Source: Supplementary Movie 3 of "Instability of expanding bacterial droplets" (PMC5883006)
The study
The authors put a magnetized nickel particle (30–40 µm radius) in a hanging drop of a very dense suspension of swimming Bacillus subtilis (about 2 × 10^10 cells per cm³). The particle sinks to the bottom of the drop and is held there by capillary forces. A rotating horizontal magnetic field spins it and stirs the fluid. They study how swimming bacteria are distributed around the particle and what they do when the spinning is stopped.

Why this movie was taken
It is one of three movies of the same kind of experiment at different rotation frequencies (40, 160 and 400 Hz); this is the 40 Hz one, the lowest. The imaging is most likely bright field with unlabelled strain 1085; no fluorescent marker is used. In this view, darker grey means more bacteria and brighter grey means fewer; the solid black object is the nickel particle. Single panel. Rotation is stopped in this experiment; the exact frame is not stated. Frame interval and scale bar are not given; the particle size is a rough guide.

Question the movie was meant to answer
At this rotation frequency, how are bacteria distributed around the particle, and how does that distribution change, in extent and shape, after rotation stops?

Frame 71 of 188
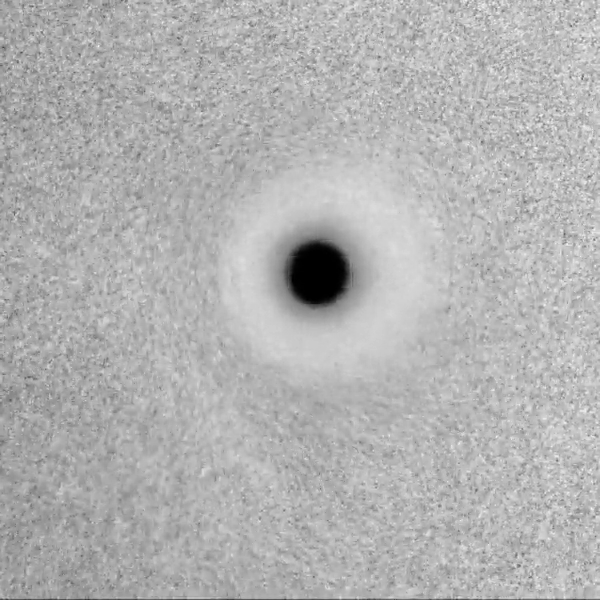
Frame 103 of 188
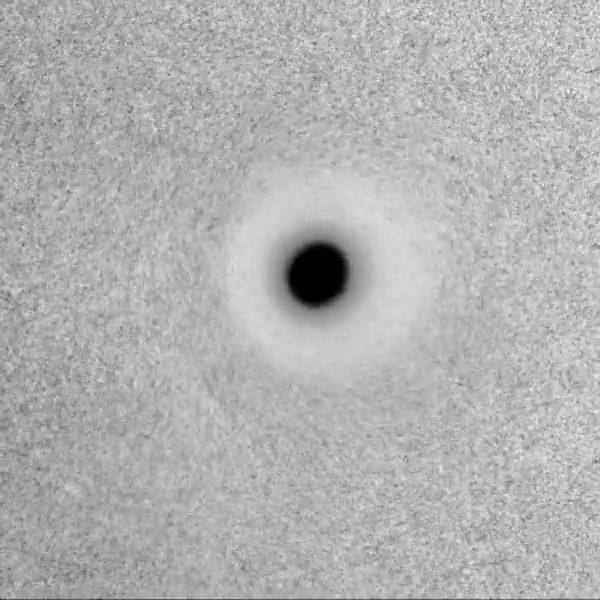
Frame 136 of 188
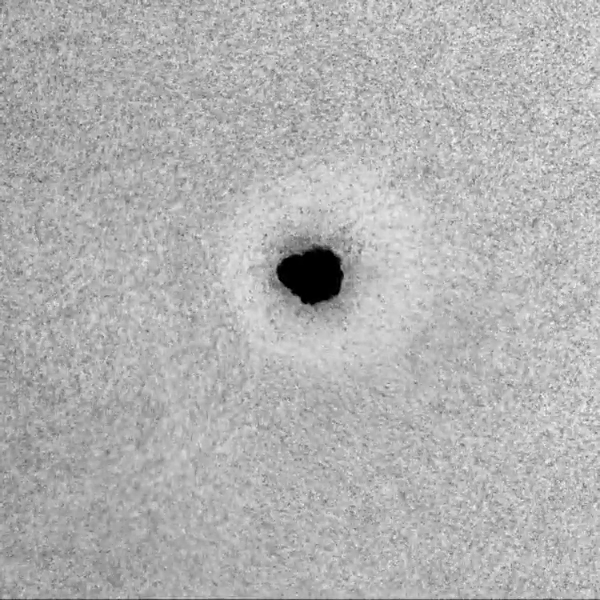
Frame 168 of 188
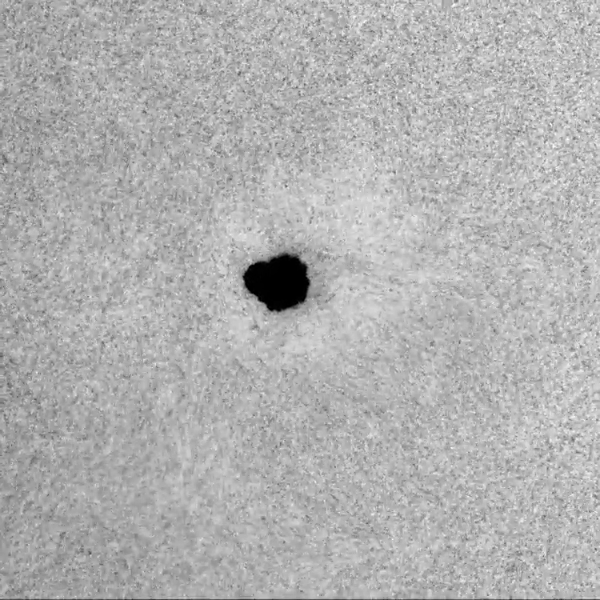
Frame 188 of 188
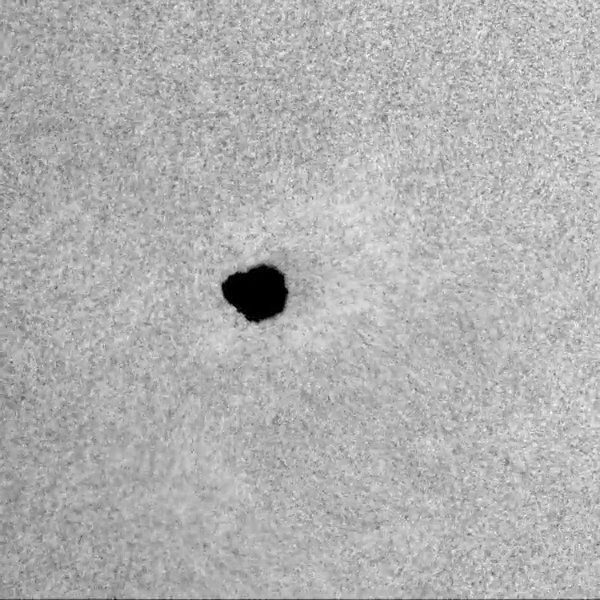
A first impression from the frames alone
Weak circulation outlasts the stop. The earlier notes measured circulation falling about sixfold within a frame and then persisting in the old direction while fading. For water-like viscosity, momentum over 100 to 150 µm diffuses away in roughly 10 to 20 ms, so local fluid inertia should vanish almost at once. A long tail therefore points to aligned cells still swimming along the old streamlines, to an unusually low effective viscosity of a dense pusher suspension (reported in other bacterial suspensions), or to slow spin-down of the whole drop. The movie cannot choose between these.

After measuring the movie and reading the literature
Bacteria keep circling after the stirrer stops
In three of three movies, most of the stirred flow is lost within a frame or two of the particle stopping, but the dense bacterial suspension around it keeps drifting round in the old direction and fades over about a second; why it does so was not tested.

The cause was not tested: none of these movies has non-motile cells. What is seen is the residual flow itself, in three of three movies (one stop each).

A spinning nickel particle stirs a very dense suspension of Bacillus subtilis. At 40 Hz the driven flow outside the halo falls from 6.4-6.9 to about 1 px/frame within one or two frames, less steeply further out, then fades in the old direction with an e-folding of 33-40 frames. The particle is not turning. Early after the stop 8 of 8 sectors share the old sense; by frame 152 one has reversed. None of 486 overlapping test annuli in undisturbed Movie 1 frames reaches the early tail. The 160 and 400 Hz movies repeat it. Units are inferred: at about 29 fps and 1.08 um per pixel, the tail peaks at 31-39 um/s and lasts about a second.

Some rivals fare badly. In a 2D calculation from the measured profile, water removes nearly all motion in 0.1 s. A fluid thin enough to coast for a second should not lose most of its speed in one frame. I favour, at about 60%, collective swimming flow that remembers the imposed rotation. Peak tail changes only from 0.96 to 1.21 px/frame over a tenfold range of drive frequency, and lies in dense suspension outside the halo core.

Several measurements go against this reading. At r = 240 px the tail is a near-constant 0.22-0.28 of the drive in all three movies, as a passive fluid would give. The widest vortex decays slowest. Decay is the same order as background memory but shorter in two of three movies, and the order of movies does not match. Texture alignment is lost within about five frames, although blur makes that proxy poor. Drop-wide spin-down therefore keeps about 15%.

The source paper, in the text and Figs 1-4 read, analyses density and front motion, not azimuthal flow after the stop. Fig. 5 (simulation), Movie 4 (OCT) and Movie 5 were not opened. The nearest paper opened, PMC4814579, reports release of trapped cells and fading depletion in a dilute suspension. What is left as new is a measured residual circulation in the dense regime. A 2009 study by the same group, recalled and not opened, may have used decaying stirred vortices. Decisive test: equal-density non-motile cells, drops of different size, and a recorded frame rate.

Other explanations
(a) Local passive inertia at water viscosity, about 3%: gone in 0.1 s and spreads outward in the 2D calculation. (b) Slow passive spin-down of the whole drop, about 15%: favoured by tail proportional to drive at r 240 (3 of 3 movies) and by slower decay for the widest vortex; disfavoured by a tail confined within about 240 px in Movie 3, 260 in Movie 1 and 300 in Movie 2. The opposite sign beyond 260 px in Movie 3 is also there before the stop and is absent in the other two, so it is not evidence. Movie 1 spin-up at r 200-260 is 85-92% complete in one frame against a tail of about 27% of drive; a linear passive fluid should be start-stop symmetric, but driven speed halved between start and stop, so this is weak. (c) Unusually low effective viscosity with inertia, about 8%: a second-long coast needs about 2e-8 m2/s, 50 times below water, and then little speed would be lost in the first frame. If low viscosity means active stress balancing shear, it merges with the best explanation. (d) Aligned single cells swimming on without collective flow, about 12%: texture order at r 130-160 falls from about 0.14-0.17 to 0.02 in about 5 frames, but this proxy is blur-sensitive and gave weak signals (0.03-0.10) even along local flow. No azimuthal broadening of the correlation peak, which does not separate polar swimming from advection. (e) Particle turning or PIV noise, about 2%.

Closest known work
Nearest opened: PMC4814579 (passages), same group, rotating nickel particle in B. subtilis about 100 times more dilute. Same: cells align along streamlines, trapped cells are released and the depletion zone fades after cessation. It says 'once the macroscopic flow terminates' and, in the passages read, reports no lingering circulation. Left as new: a measured residual circulation in the dense regime, in 3 stops. 
PMC11929451 (passages): self-sustained vortices in confined bacterial suspensions with a spin correlation time; confined and not imprinted by a stirrer. 
It cites Sokolov & Aranson 2009 (PRL 103, 148101, viscosity reduction), which I recall, but did not open, as using decay of a stirred vortex in a B. subtilis film. If so it is the closest precedent and leaves little new beyond geometry and drive dependence. 
PMC7007524 not available. PMC6203773 and PMC5095218: openings seen in search only.

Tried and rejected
Start-stop symmetry in Movie 1: 8-15% slow rise against a 27% tail; not decisive because driven speed halved in between. Tail/drive ratio rising outward: rejected as evidence, since passive diffusion gives the same flattening. Match of decay time to background memory: same order but not matched movie by movie. Strict saturation: fails at r 220-240. Texture alignment: too weak and blur-sensitive. Correlation-peak broadening: no azimuthal excess. Driven speeds at inner radii at 160 and 400 Hz (correlation 0.4-0.5) not used. Movie 2 was decoded every second frame and displacements were halved.

